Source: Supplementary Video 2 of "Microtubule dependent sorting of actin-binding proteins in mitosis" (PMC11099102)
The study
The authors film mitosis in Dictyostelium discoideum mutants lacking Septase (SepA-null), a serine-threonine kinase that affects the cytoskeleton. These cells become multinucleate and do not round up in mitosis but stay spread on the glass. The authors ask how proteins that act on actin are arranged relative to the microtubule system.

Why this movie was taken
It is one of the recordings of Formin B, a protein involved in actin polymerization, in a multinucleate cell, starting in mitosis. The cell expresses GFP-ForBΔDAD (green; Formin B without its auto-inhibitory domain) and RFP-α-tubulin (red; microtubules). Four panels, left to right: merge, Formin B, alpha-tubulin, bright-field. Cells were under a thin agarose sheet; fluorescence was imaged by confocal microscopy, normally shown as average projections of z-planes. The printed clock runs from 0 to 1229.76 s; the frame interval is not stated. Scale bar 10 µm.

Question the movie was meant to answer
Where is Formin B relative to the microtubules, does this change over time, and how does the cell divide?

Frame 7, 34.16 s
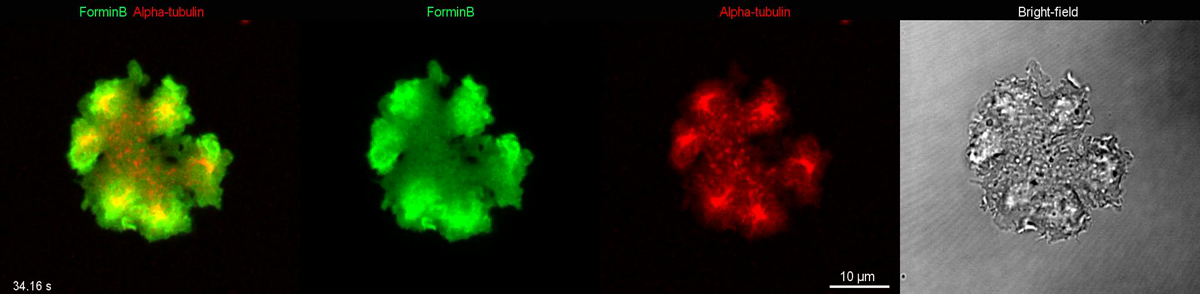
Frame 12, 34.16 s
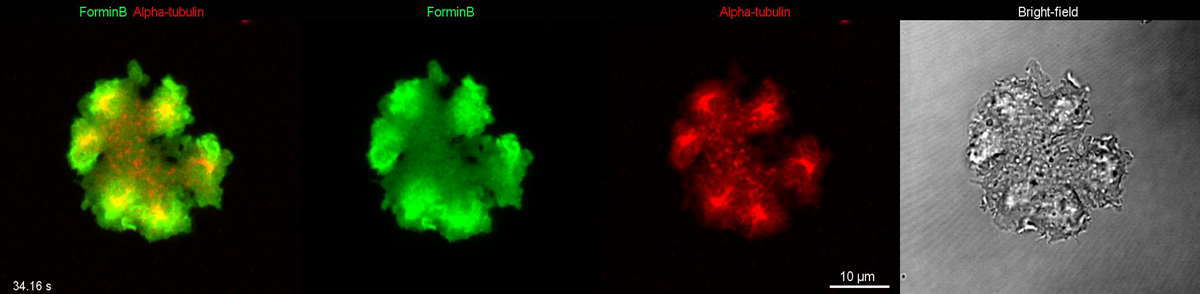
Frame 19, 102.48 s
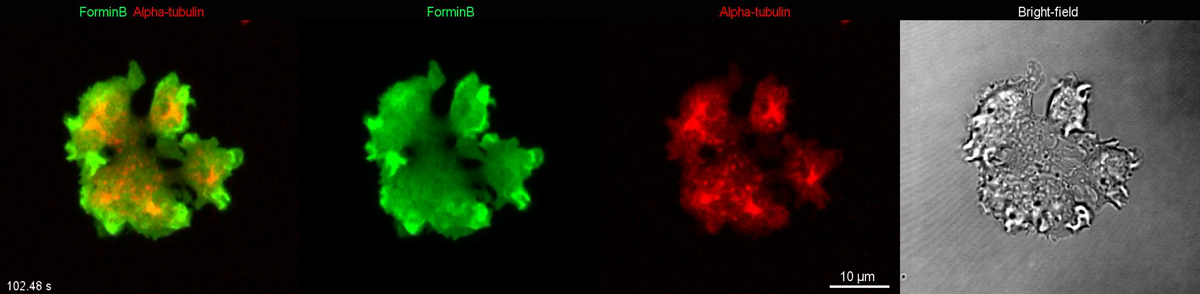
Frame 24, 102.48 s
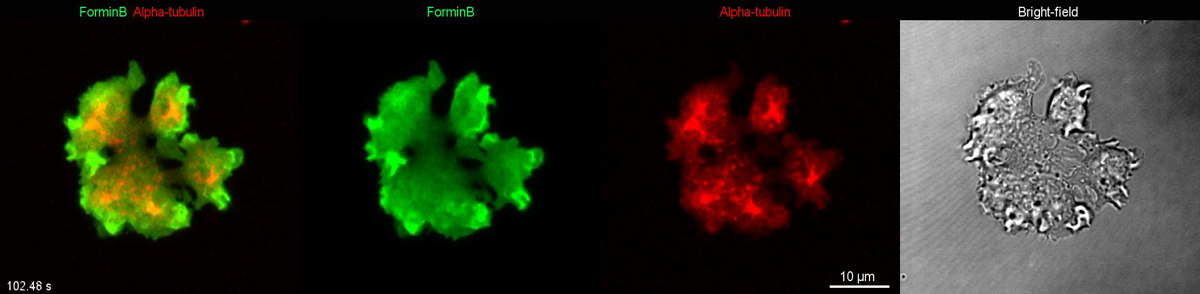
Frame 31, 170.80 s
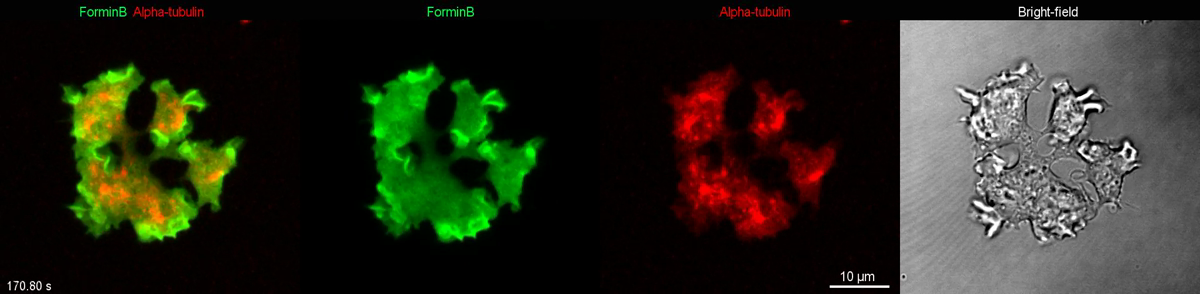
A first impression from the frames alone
Cytokinesis appears to open from gaps inside the cell as well as from marginal clefts. Frames: signal-free gaps appear in thin, Formin B-poor cytoplasm at 34-102 s. They enlarge and merge by about 205 s, leaving thin bridges and pieces arranged in a ring. The notes estimate that one grew from about 1.5 to 30 µm² by 171 s. Known: an expanding central ring furrow has been described in another multinucleate Dictyostelium cell (PMC9016623), so the mode is not wholly new. Here, several gaps start separately and merge. Inference: myosin II contraction, lobe traction and dewetting of a very thin sheet could each contribute. The left gap lies very near a marginal notch and a folded ruffle, so it may be a notch bridged by a ruffle.

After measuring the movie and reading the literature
Dividing giant amoeba also opens holes inside itself
In one filmed cell, a flat amoeba with several nuclei seems to have been cut not only from its edge but also by two or three gaps that appeared inside its outline between the microtubule asters, grew and merged, much like a single ring-shaped cut already described for these cells.

Flat, multinucleate Dictyostelium cells are described as dividing by furrows that cut in from the edge. In this one cell, three gaps also appear inside the outline. That they are present is clear; that they began there is likely but not proven.

Between 34 and 102 s dark spots deepen beside the right lobe, near the centre above it, and between the left asters, 4-8 µm from the nearest aster peak. In Formin B signal each spot stays behind a brighter wall at all six samples up to 171 s, whatever the smoothing. The right gap grows from 1.7 µm² at 68 s to 25-29 µm² at 171 s, partly by absorbing a slit. By 205 s the upper gap has joined the top cleft, leaving thin bridges.

Evidence against an interior origin must be weighed. In Video S1 a 'hole' is really an inlet from the edge whose mouth closes; my wall test reads it as open while it is open, but as enclosed (wall 83) once it shuts. The top cleft here looks closed in one sample. In the tubulin channel the right gap is not separated from outside at 0 s, and it sits at the root of a thin lamella filling a notch; the left gap lies along a fold towards another notch. Samples are 34 s apart and the spots are already dim in the first. What still favours interior opening is that the spots begin as dim cytoplasm and empty gradually, whereas the S1 inlet is empty throughout. I put at least two interior openings at 0.65 and all three at 0.4.

None of the three other movies repeats it. S3 shows an aster-ringed centre thinning in both channels, but it ends before any opening; S4 is confounded by neighbouring cells.

The cause is untested. Myosin II and cortexillin lie between asters in other cells of the mutant, which fits contraction; lobe traction and thin-sheet dewetting fit equally.

The source paper prints the gaps in Fig. 2 bright-field at 102 and 171 s but names only unilateral furrows. The same group had already reported a central furrow starting without contact with the perimeter, in six cases among 89 experiments. What remains new is several such gaps merging in one cell: a modest new case of a known kind, to be settled by fast z-stacks with membrane and myosin labels.

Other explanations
1) Bridged or lamella-covered marginal inlets. For: S1 and the S2 top cleft; the right gap lies at the root of a thin smooth lamella filling the right notch at 0 s and is unwalled in red then; the left gap lies along a fold leading to a notch. Against: sites are not empty at 0 s, and darken over 3-4 samples behind GFP walls of 69-83. Probability that this explains all but at most one gap: 0.3; for the left gap alone about 0.5.
2) Vacuoles or macropinosomes. For: rounded bright-field outlines. Against: near-background in an average projection, irregular growth to 25-31 µm², fusion with the outside cleft. 0.05.
3) Continuous thin cytoplasm at first: probable before about 100 s (residual signal in both channels); later the gaps join the outside. Affects timing, not outcome.
4) Cause: myosin contraction, outward lobe traction or thin-sheet dewetting. Cannot be separated here; no probability given.
5) Focus, projection, clipping or splice artefact as the whole cause: unlikely, since green, red and bright-field agree.

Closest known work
Nearest: PMC9016623 (opened; its figures not viewable). Same mutant and group; a central furrow starts without contact with the perimeter, expands as a ring and leaves thin bridges; six cases among 89 experiments; it also states that furrows fuse when they meet. Same: interior aster-free start, expansion, bridges. Left as new: several such gaps in one cell, merging with each other and with marginal clefts (one cell).
PMC7349700 (opened by keyword, checks, not read in full): border furrows that join laterally in fused cells; no interior holes in the passages returned.
PMC5490010 (opened in passages): toxin-induced endothelial tunnels by cellular dewetting; analogy only, not cytokinesis.

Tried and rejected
Single-threshold enclosure rejected as proof of a hole (mislabels the top cleft at 137 s and the S1 inlet). The lowest-wall test was calibrated: correct for open clefts, but it cannot detect an inlet already closed, so the probability was lowered from 0.75 to 0.65. S1 rejected as a repeat. S3: no hole at 20% of cell brightness; centre thinning only, GFP minimum 67 to 30 (background 15), red 54 (frame 40) to 15 (background 2). S4 not used as support. Frames 7-42 are 6 samples, not 36. Searches for interior or multiple holes in dividing Dictyostelium found nothing closer than PMC9016623.

